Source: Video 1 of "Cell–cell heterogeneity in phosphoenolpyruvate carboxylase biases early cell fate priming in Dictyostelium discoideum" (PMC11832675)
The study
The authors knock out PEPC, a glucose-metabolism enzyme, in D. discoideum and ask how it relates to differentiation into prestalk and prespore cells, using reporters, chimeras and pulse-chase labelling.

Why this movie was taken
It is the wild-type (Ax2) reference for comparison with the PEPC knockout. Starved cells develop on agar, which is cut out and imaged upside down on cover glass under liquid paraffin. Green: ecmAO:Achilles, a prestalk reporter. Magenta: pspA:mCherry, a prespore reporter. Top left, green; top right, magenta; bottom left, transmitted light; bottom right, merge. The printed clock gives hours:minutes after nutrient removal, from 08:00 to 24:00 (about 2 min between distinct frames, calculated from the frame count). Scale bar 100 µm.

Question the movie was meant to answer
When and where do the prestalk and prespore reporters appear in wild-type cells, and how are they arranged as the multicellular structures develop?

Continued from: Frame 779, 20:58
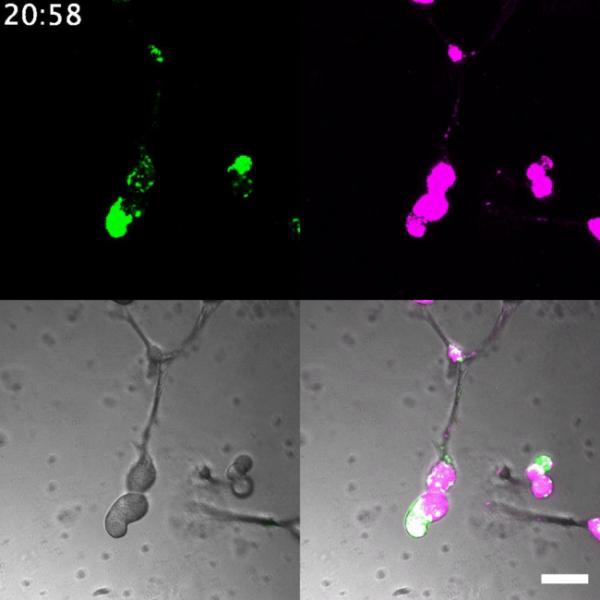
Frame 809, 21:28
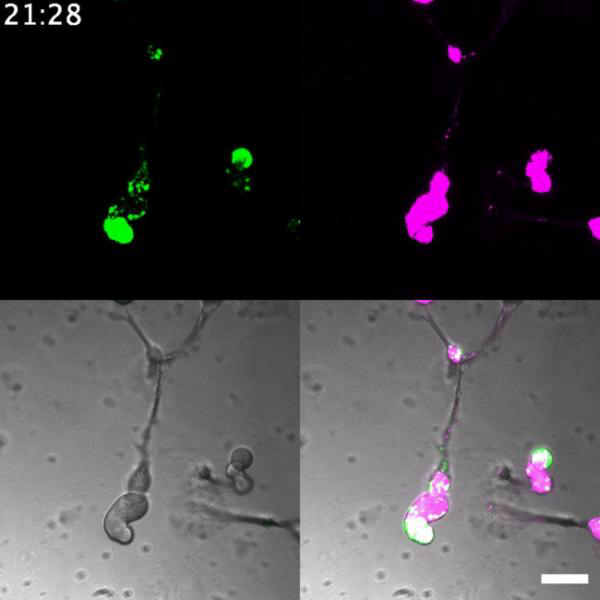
Both bodies keep passing cells forward through their waists, and in the neighbour this now includes scattered ecmAO cells. Its rear lobe narrows from about 60 to 45 µm and its rear advances roughly 20 µm, while the waist stays put, supporting a fixed constriction such as tight sheath. ecmAO cells, sparse in the front lobe at 20:58, now lie along it right up to the prestalk cap, with others still in the rear lobe. They therefore probably travel through with the prespore cells, and this movement alone doesn't show upper-cup sorting.

The prestalk cap gathers into a compact, rounded mass and curls sideways, mostly after 21:12, with little net advance. pspA closes the speckled gap behind it by about 21:18 and follows the outside of the bend.

The smallest body repeats the pattern: its ecmAO cap rounds up and advances about 15 µm, its front lobe swells with prespore cells, and its rear lobe shrinks. No stalk is visible in either body, so these movements still fit tip re-aiming and migration better than culmination.

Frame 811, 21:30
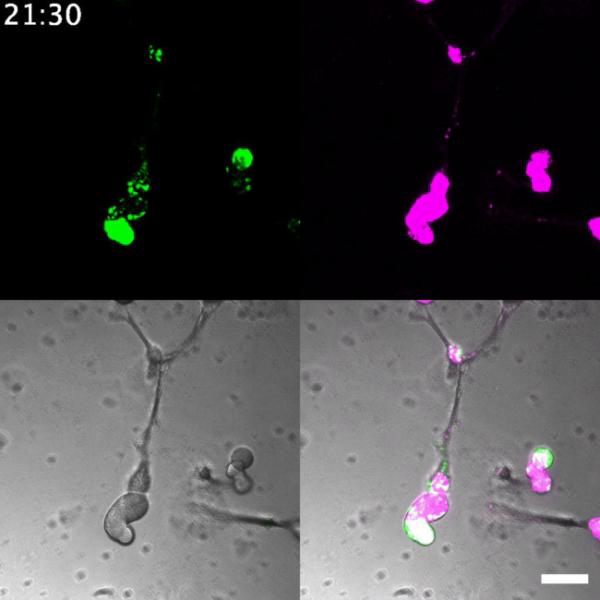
Both bodies hold their shape over these two minutes, and their waists stay put. The neighbour's curled prestalk cap advances only about 3 µm, roughly the earlier slug pace, while its rear lobe barely moves.

The amount of pspA in the two tips doesn't change. In the neighbour's cap, a faint seam that set off a pspA patch blurs, so the patch looks larger although the overlapping signal is the same. In the smallest body's cap, the ecmAO signal becomes mottled around a dimmer centre. Such small internal changes fit cells rolling or exchanging places within the caps, or a slight focus shift. New mCherry could hardly be made and mature this fast, so nothing here shows prestalk cells converting.

Scattered ecmAO cells change arrangement slightly, including in the stationary shed remnant, consistent with continued crawling or the same focus shift. No stalk is visible.

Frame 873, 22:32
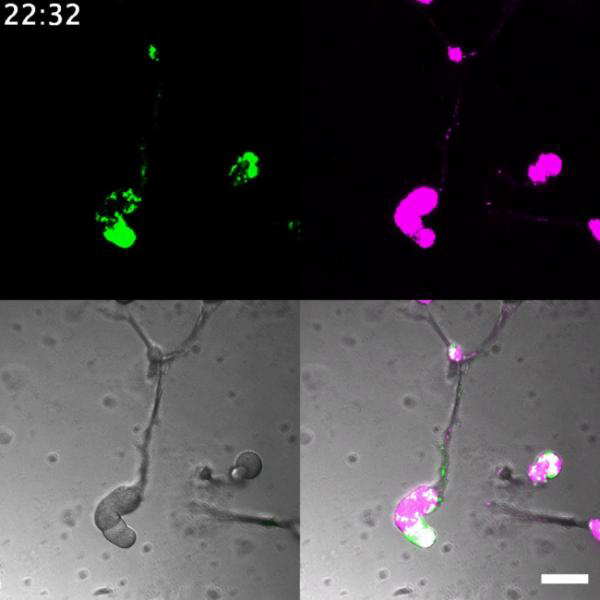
The neighbour slug finishes pulling its rear through the fixed waist. Its rear lobe shrinks quickly and is absorbed by about 22:00, and the constriction then disappears from the body, leaving a thin tail at its former site. This supports a tight sheath rather than a lasting boundary between tissues. The front gains only a few micrometres while the rear advances about 40 µm, so prespore cells pile up behind the curled tip. A few ecmAO cells stay in the tail, like a shed rearguard.

From about 21:40, pspA in the tip becomes a distinct patch, later cut off from the main prespore mass by a narrow, speckled gap. Bright ecmAO fingers extend back from the cap across this gap, so prestalk cells are probably exchanging places with prespore cells, or the tip is tilting.

The smallest body contracts into a ball with a small rear nub. Its ecmAO cap becomes a ring around a dim centre by 21:52, then opens and breaks into patches reaching the nub. This may be rolling or prestalk redispersal. No stalk is visible.

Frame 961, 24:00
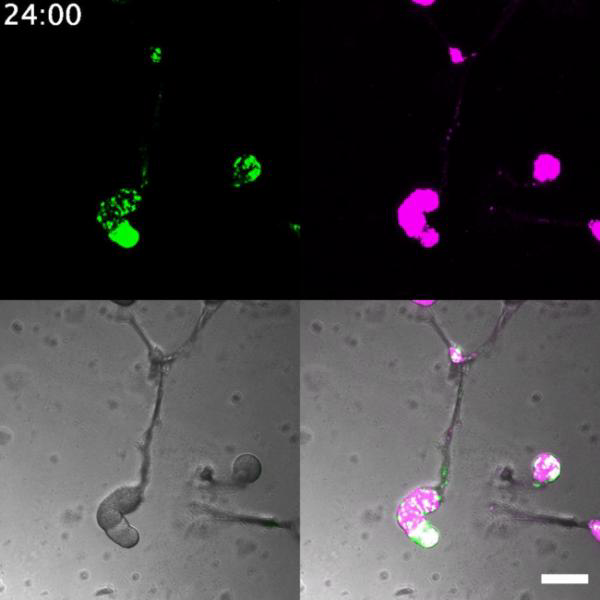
The neighbour slug has nearly stopped, but its prestalk–prespore pattern holds. It shifts only about 5 µm in 88 minutes, no more than nearby fixed debris, so this is probably drift. The ecmAO fingers behind the cap retract or disperse, leaving a compact prestalk cap with a sharper border and more ecmAO signal spread through the prespore mass, as expected of anterior-like cells. pspA remains strong in the tip and its separating gap remains partly filled, so sorting there stays incomplete.

The smallest body loses its visible axis. Its ecmAO cells form an arc until about 23:16, then scatter as the rear nub is absorbed, leaving a ball about 55 µm across. This favours prestalk redispersal, perhaps after loss of a stable tip organiser, though a cap rolled out of focus remains possible.

By 24:00 no stalk or spore head is visible. Wild-type cells on open agar usually culminate by about this time. Slugs held between agar and a cover slip are kept from rising to culminate (PMC6478855), so confinement here probably prolongs the slug stage.

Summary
Starved Ax2 cells gather into mounds, diverge into prestalk and prespore cells, and sort them along a head-to-tail axis, probably through cAMP chemotaxis and differential adhesion. At 08:00 pspA already marked scattered cells in streams and mounds, while ecmAO was faint and sparse. Both rose as mounds rounded up, one mound visibly turning (08:56–09:20), and by 09:52 ecmAO cells filled the largest mound's tip; smaller mounds sorted soon after. From 10:16 to 11:56 the bodies elongated with pspA-poor prestalk fronts and prespore bodies, and many ecmAO cells stayed scattered behind. They then migrated as slugs, the tip leading turns. Around a crossing of two slugs, a remnant of both cell types was left behind (pspA column parted by 14:20, separate by 16:44). From about 13:00 pspA spread into one slug's ecmAO-rich tip, and by 19:38 it was strong there. This slug paused and shortened by 18:24, then advanced again through a fixed waist (19:52–22:00). By 24:00 it had nearly stopped with its ecmAO cap intact, and the smallest body was a ball with scattered ecmAO cells. No stalk or spore head was visible, probably because confinement under the cover glass prolonged the slug stage (PMC6478855).

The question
The movie answers this partly: clearly for arrangement, less so for onset. pspA is already on at 08:00, scattered through the streams and the compact mound, so its start was missed. ecmAO is barely present then, strengthens as mounds round up, and gathers into a tip by 09:52. Because detection and display scaling differ between reporters, this order is of visible signal, not proven promoter activation. By 11:56 each visible front is an ecmAO cap occupying about a fifth of the body in the largest slug, with a pspA body containing scattered ecmAO cells. The separation is sharpest in these young slugs; later, pspA also fills much of the tip (19:38 to 24:00). Saturated display hides later changes in the bodies, and fruiting-body patterns were not reached.

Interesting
1. pspA increases in a prestalk tip that began almost free of it: at the outer end of one slug's cap the displayed signal rises about eightfold between 12:50 and 19:38, while ecmAO there stays saturated. Prespore cells may move in, or convert while retaining stable mCherry. The rise is fairly certain in this slug and bleed-through is unlikely, since early tips were equally bright in ecmAO but dark in pspA; its cause is uncertain. Optical sections and a short-lived pspA reporter, with single cells tracked, would separate these.

2. The smallest body loses its prestalk cap (about 22:00–24:00), and the shed remnant holds both cell types for over seven hours without a clear cap. Very small groups may fail to maintain a tip organiser. I have low to moderate confidence, since a cap could be out of focus and this body sorted well earlier. Cutting slugs to known sizes, with cAMP-wave imaging in three dimensions, would test it.

3. Cells pass through a waist that stays in place while the slug advances (19:52–22:00). A tight sheath ring probably holds it, with moderate confidence. Labelling sheath cellulose, or locally digesting it with cellulase, should reveal or release the constriction.

